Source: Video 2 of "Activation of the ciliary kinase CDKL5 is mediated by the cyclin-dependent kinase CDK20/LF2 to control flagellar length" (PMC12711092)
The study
The authors use the green alga Chlamydomonas reinhardtii, which swims with two flagella, and mouse cells to ask how the protein kinase CDKL5 is regulated and what it does in cilia and flagella. In Chlamydomonas the CDKL5 gene is called LF5.

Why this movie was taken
It is part of the basic description of motility in the lf5 mutant (allele lf5-2, a deletion that removes the part of the gene encoding the kinase domain and also two uncharacterised neighbouring genes). A companion movie, S1 Video, shows wild-type cells. Single panel, grey-scale transmitted light with no fluorescent marker; the methods describe swimming recordings under red light with a 10× phase objective on an inverted microscope. The clock at top left runs from 17:08:39.292 to 17:08:42.277, so about 3 s over 134 frames (roughly 22 ms per frame if evenly spaced). Scale 0.615 µm per pixel, as stated by the authors; there is no scale bar.

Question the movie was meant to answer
How do cells lacking CDKL5 swim, in terms of path shape, direction and speed?

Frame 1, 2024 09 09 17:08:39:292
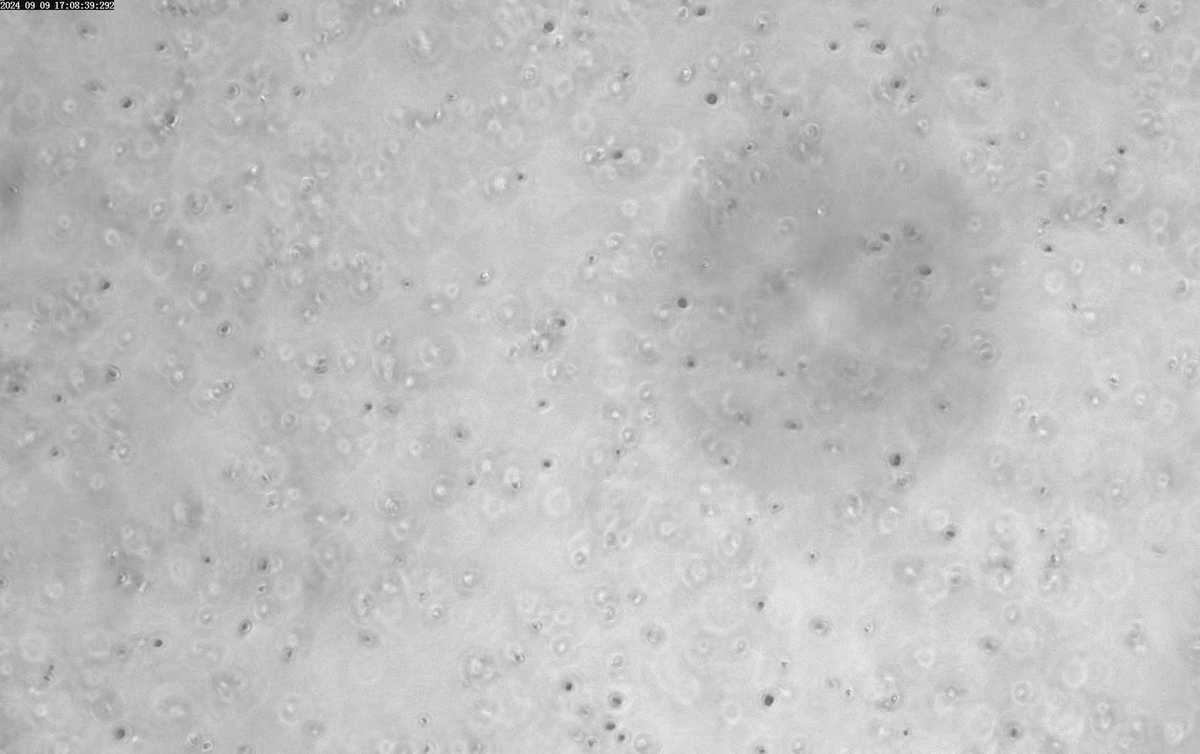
Each small body is a single lf5-2 *Chlamydomonas* cell, a unicellular alga that normally pulls itself forward with two anterior flagella. In wild type, dynein motors slide the axonemal microtubules to drive a breaststroke at roughly 50-60 beats per second. The stroke is slightly non-planar, which rolls the cell 1-2 times per second, and a small force difference between the two flagella bends the path into a helix (PMC7617974), usually shallow and covered at around 100 µm/s or more. LF5/CDKL5 is a flagellar kinase; in earlier work null mutants had extra-long flagella and swam abnormally (PMC9733891). Longer flagella meet more drag and could alter beat frequency, waveform or the balance between the pair, so the movie asks whether these cells still swim forward, straight and fast. Because lf5-2 also lacks two neighbouring genes, any defect could not be pinned on the kinase from this movie alone. Red light should barely excite the channelrhodopsins, so steering by light is probably minimal.

The cells now form a dense suspension spread through the depth of the fluid: some are sharp, dark bodies, while many appear as pale rings because they lie above or below focus. They are scattered across the field without gathering on one side or forming one large aggregate. Flagella are not resolved, and a single frame cannot tell swimmers from drifting or stuck cells.

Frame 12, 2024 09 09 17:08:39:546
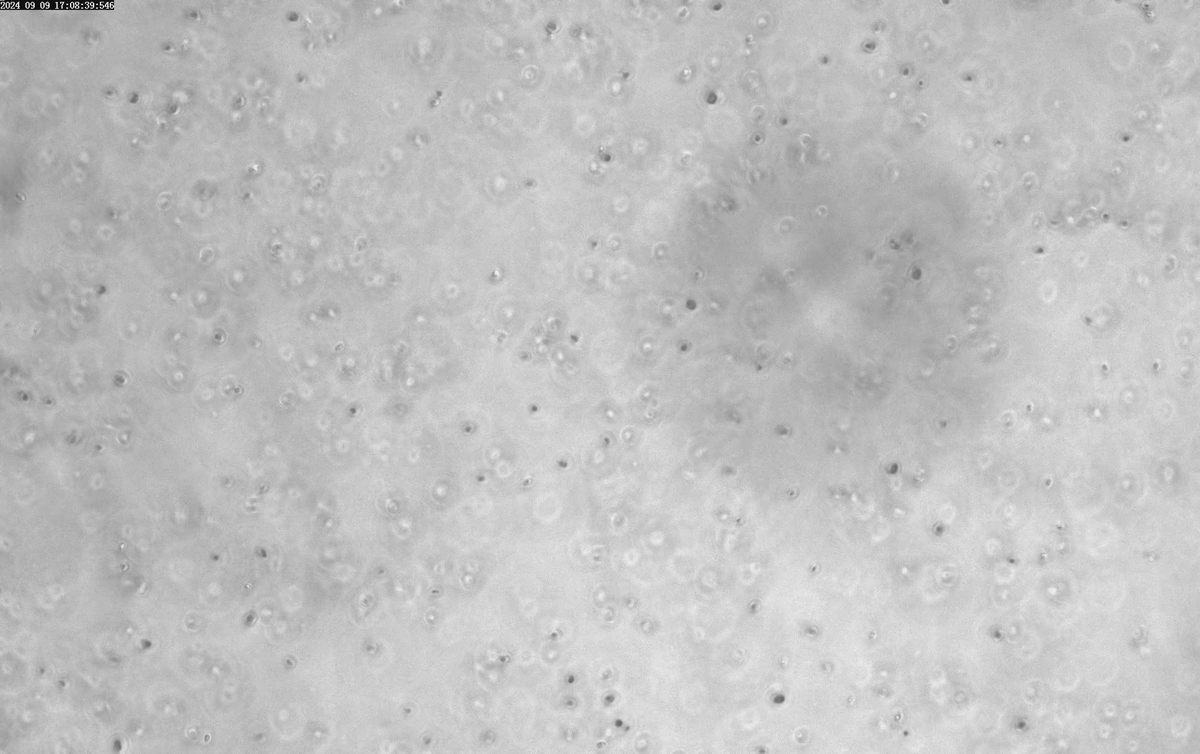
Most lf5-2 cells are swimming under their own power, but slowly. The dark cells that can be followed typically end up about 10 µm, one body length, from where they were 0.25 s earlier (mostly 5-16 µm, or 19-64 µm/s), whereas a wild-type cell at 100 µm/s would cover about 25 µm. These distances take about 1 µm where the stated scale gives 0.6, because the frames appear to have been reduced about 1.6-fold; the stated scale would make the bodies far too small for *Chlamydomonas*. The headings of some 160 cells cancel almost completely, which argues against a common current, and the steps are far too large for Brownian motion or sinking of a cell this size. Dynein-driven flagellar beating is therefore still producing thrust without the LF5 kinase.

Many cells hold their heading, but some curve strongly and about one in eight ends the interval pointing more than 90° away from where it began. Slow advance could come from weakened or poorly coordinated strokes on overlong flagella, but flagella are not resolved. Some cells also change focus, so they probably swim partly up or down and their true speed is underestimated. A quarter second is too short to judge a helical path.

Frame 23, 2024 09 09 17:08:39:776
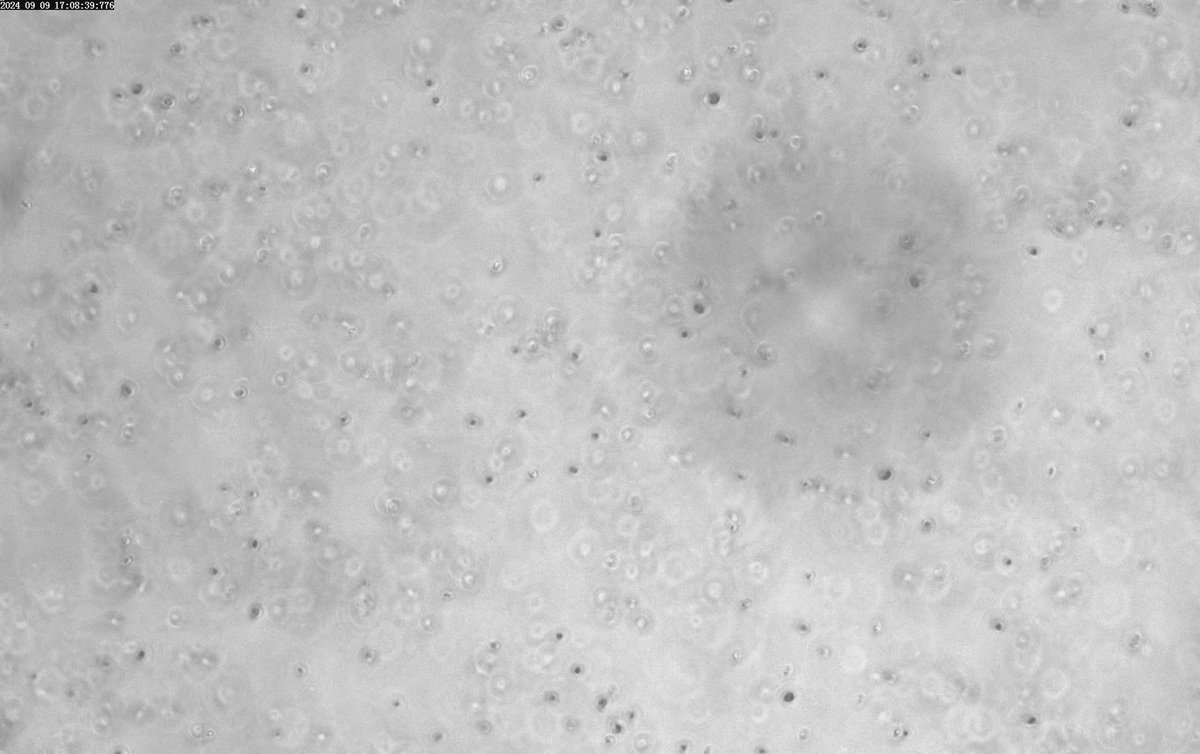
The lf5-2 cells keep swimming slowly and in unrelated directions, so the modest advance in the last interval was not a brief pause. Tracked cells again move about one body length, 10 µm, in 0.23 s (median about 44 µm/s, mostly 17-69 µm/s). One prominent dark cell nearly holds its place while its neighbours move, so the fluid around it is hardly carrying anything.

The paths are not all straight. Most cells turn by less than 30° in the interval, but one dark cell swings through about 150° while staying within a few micrometres, so its flagella are working yet spend their thrust on turning. Sustained beating with uneven pull from two overlong flagella could do this, as could a cell rolling along a wide, tight helix seen in projection. Some cells change focus as they move, so part of their travel is probably vertical. The steps remain too short to show a full helical turn.

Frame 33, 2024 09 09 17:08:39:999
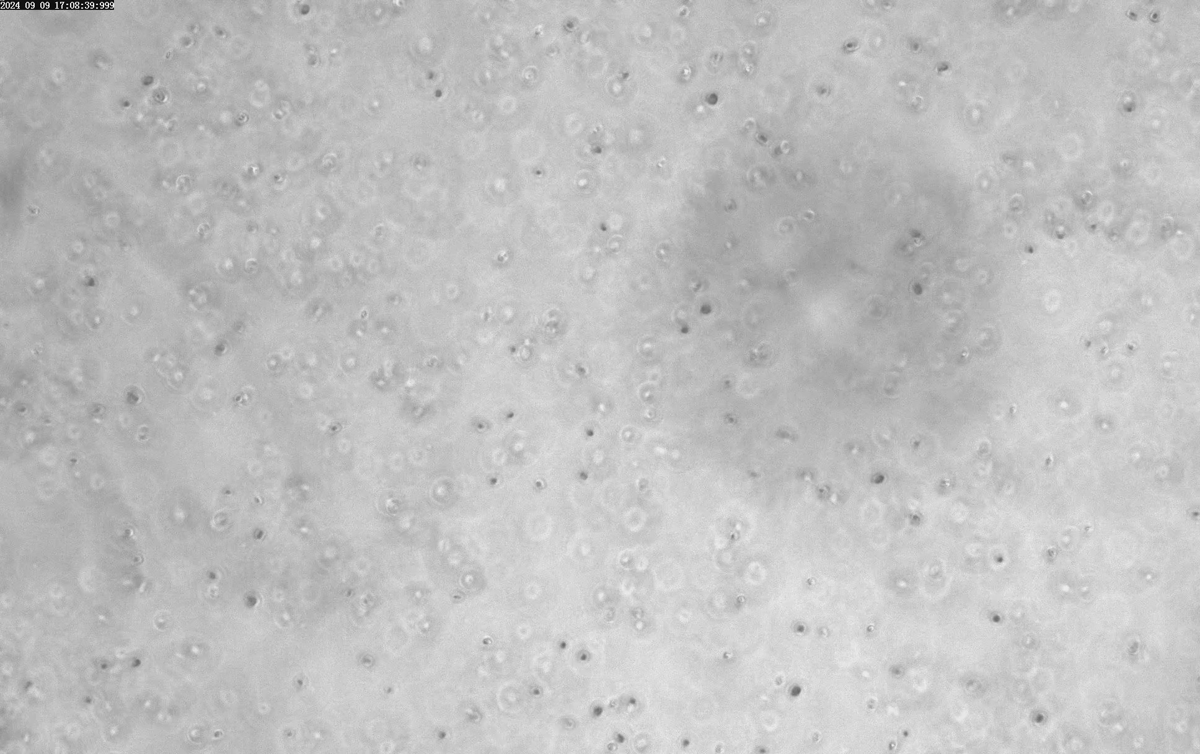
The lf5-2 cells keep beating through the interval, and several now show that sustained thrust does not mean a straight course. A cell this small stops almost at once when thrust ceases, so occasional beating with long pauses would look jerky. Instead, tracked cells typically gain about 10 µm in 0.22 s (mostly 4-15 µm, median about 44 µm/s), matching the earlier intervals. Frames about 22 ms apart are close to one normal beat cycle, so they would hide any back-and-forth motion within a stroke.

One dark cell bends through more than 200° within about 6 µm, making a cusp and then moving off again. That looks like one tight turn of a wide helix rather than a stop or a switch to backward beating. Two neighbouring cells draw together while another pair separates, again showing independent propulsion. The prominent dark cell has crept only about 2-3 µm since the start, so it is probably not beating effectively; the slow creep makes firm attachment to the glass less likely. Wild-type cells typically roll once or twice a second, so this interval would cover roughly a quarter to half of a normal turn.

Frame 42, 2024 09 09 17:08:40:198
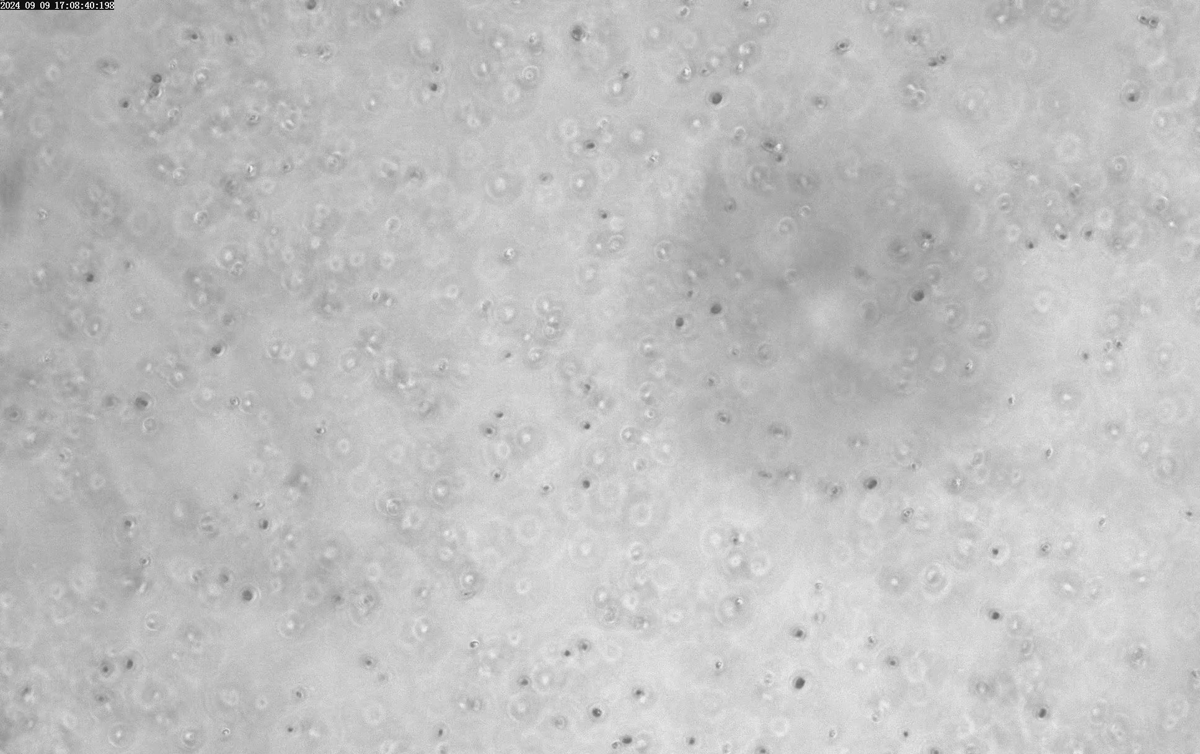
The lf5-2 cells still propel themselves slowly; most keep roughly the same heading over 0.2 s (typical turn about 20°), but a minority curve sharply. Two neighbouring cells swim apart, their separation growing from about 30 to 37 µm. Tracked cells advance about 9 µm (mostly 4-13 µm, median about 44 µm/s), while a few barely move. Another cell bends through about 200°, so cusped or looping turns are not confined to one individual.

At a normal 50-60 beats per second, a typical cell would gain only about 0.8 µm per beat, against roughly 2 µm in a wild-type cell swimming at 100 µm/s. The deficit could instead reflect slower beating with a more normal gain per stroke. Cell displacement alone cannot separate these options, nor show whether overlong flagella cause them. Vertical swimming makes these speeds underestimates, but it would affect wild-type cells in the same way.

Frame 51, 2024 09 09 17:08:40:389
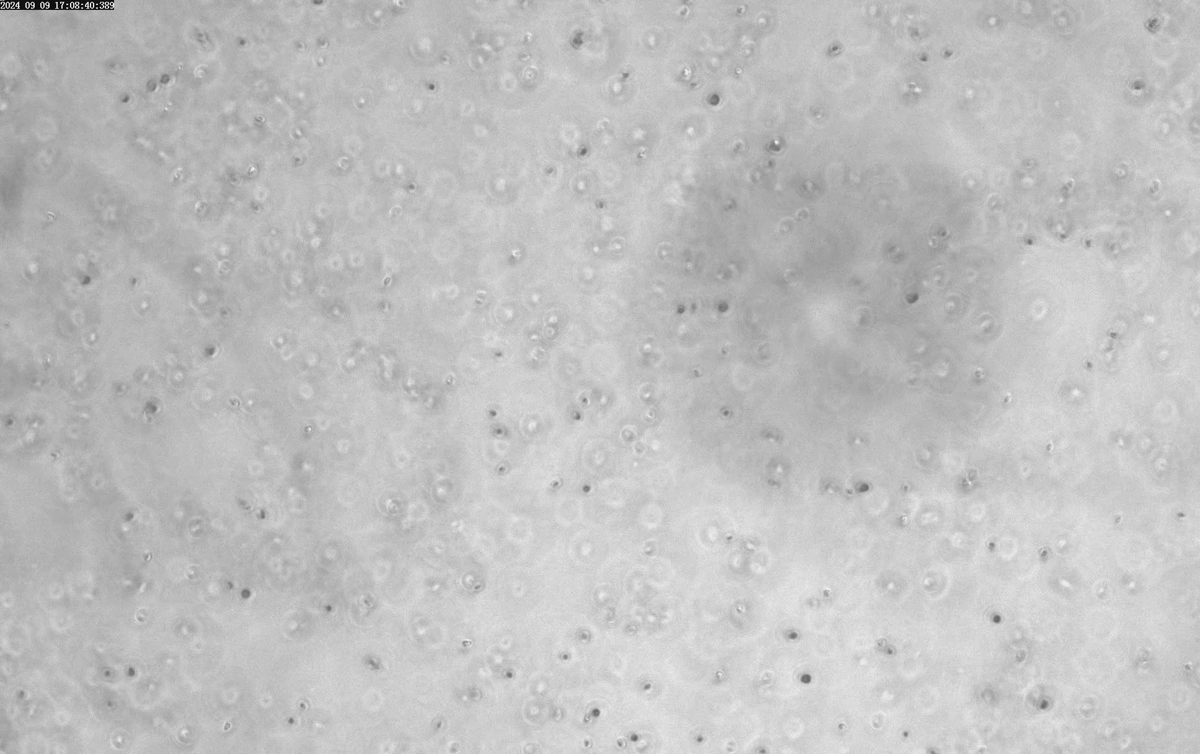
The lf5-2 cells keep a low but persistent thrust, so the slow pace has not changed a second into the recording. Tracked cells advance about 9 µm in 0.19 s (median about 46 µm/s, mostly 20-66 µm/s), while a few hardly move. This spread is probably partly real variation in beating, partly swimming through depth, and partly turning: several cells bend through more than 100° in the interval and so gain little distance.

One cell of the separating pair is now approached by a third cell travelling the opposite way. They end up about 14 µm apart, one and a half body lengths, yet neither visibly recoils or switches to backward swimming. The approached cell has also changed course since the last interval, by about 40°, as gradually as if it were swinging along a helix. In wild type, strong light or mechanical stimulation can make calcium entry into the flagella switch the breaststroke to an undulating, backward beat. No such switch is evident here, but without clear contact this encounter does not test whether the mutant can still make it. Opposed travel by such close neighbours again points to self-propulsion rather than drift.

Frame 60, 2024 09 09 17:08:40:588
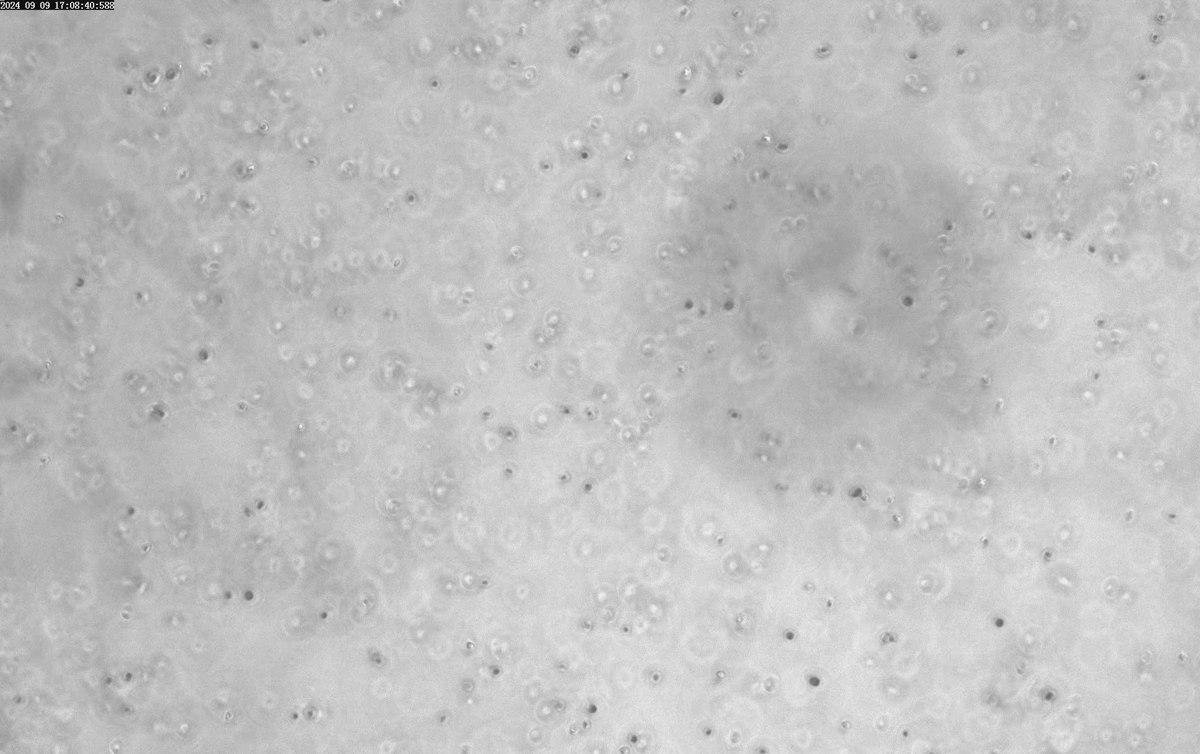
The lf5-2 cells keep up their slow thrust, and one pair shows that heading swings within a few tenths of a second. The two neighbours that had been drawing apart now travel broadly the same way, by about 11 and 7 µm, and their gap settles near 38-40 µm. The change comes mainly from one cell, which had veered one way across its mean course and now veers back. Such a side-to-side swing, spread smoothly over several beats, suits a cell rolling along a helix; a shift in balance between the flagella could do the same. The small third cell now also moves their way.

Other tracked cells advance about 9 µm in 0.2 s (mostly 4-14 µm, median about 46 µm/s) in unrelated directions, and some of them turn through more than 90°. Two adjacent cells go from dark bodies to bright-centred rings as they move, so they are probably swimming out of the focal plane, and part of their speed is missed.

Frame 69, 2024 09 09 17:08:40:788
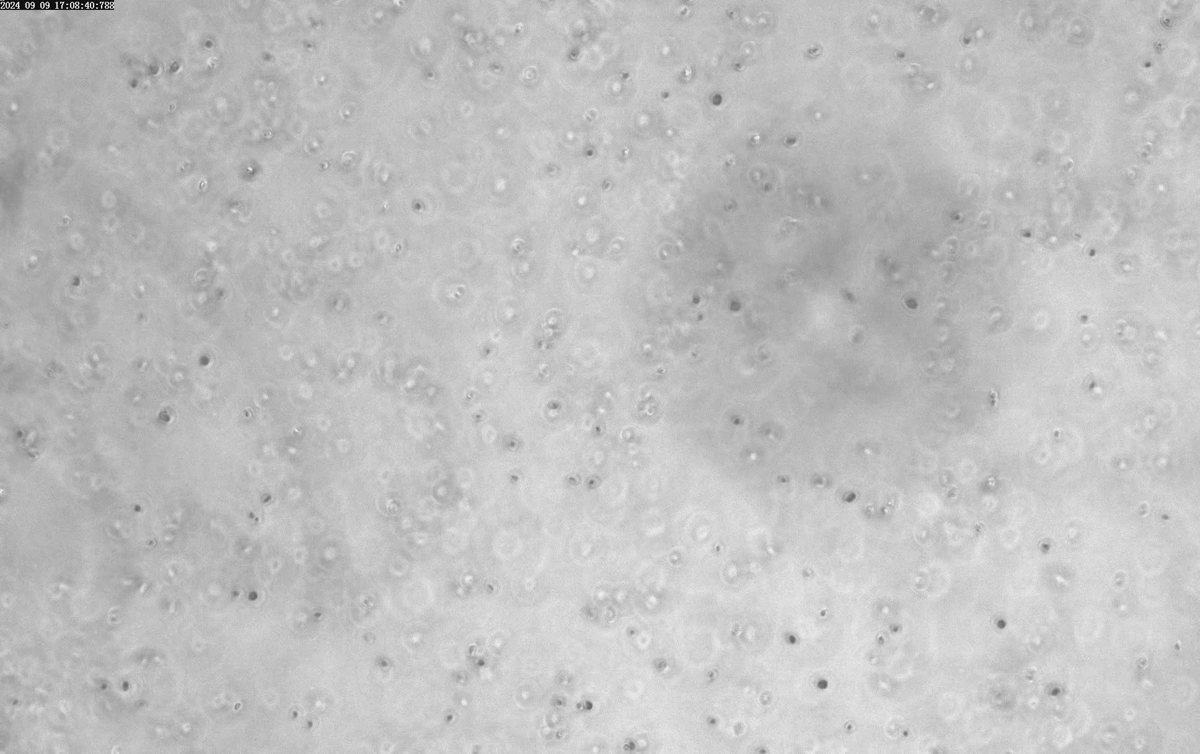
The lf5-2 cells keep swimming at the same slow pace and still as independent individuals. Tracked cells advance about 8 µm in 0.2 s (median about 42 µm/s, mostly 21-69 µm/s), and the headings of nearly 180 of them cancel out, leaving an average of only about 2 µm/s. A few neighbours, including the formerly separating pair, happen to move the same way, by about 6-8 µm each, but neither a shared current nor a shared heading is evident across the field. The prominent, almost motionless dark cell supports this: it has crept about 6 µm in 1.5 s, about 4 µm/s, which is probably close to the most that local flow could add.

The pair keeps its gap near 38 µm. Another cell bends through about 150°, while many run nearly straight. Smooth turning with continued travel fits sustained beating along curved or helical paths rather than a switch to the backward waveform.

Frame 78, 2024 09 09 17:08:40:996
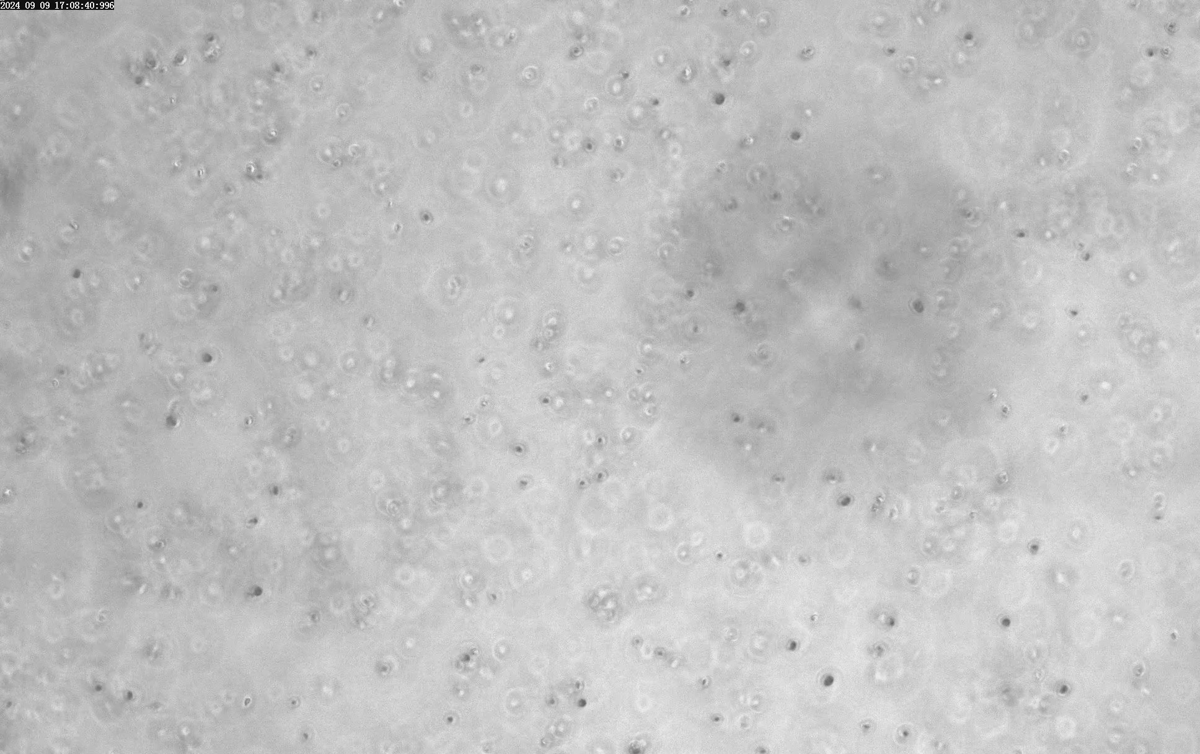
The lf5-2 cells still propel themselves slowly, and closely spaced neighbours show that flagellar thrust, more than flow, sets their tracks. Two small cells draw apart steadily, their gap widening from about 36 to 55 µm; one covers about 13 µm and the other 6 µm the opposite way. A larger cell about three body lengths from the faster one moves about 9 µm against it. Currents normally vary little over such short distances, so drift could hardly drive such neighbours in opposite directions.

Tracked cells cover about 9 µm in 0.21 s (mostly 5-14 µm, median about 44 µm/s), with no net direction. The spread is broad, from near-stationary to about 90 µm/s, but the fastest are rare and even they barely reach typical wild-type speed. The pace is not the whole defect: one cell turns through about 210° in this interval and ends only a few micrometres from where it began, so its beating gives motion without progress.

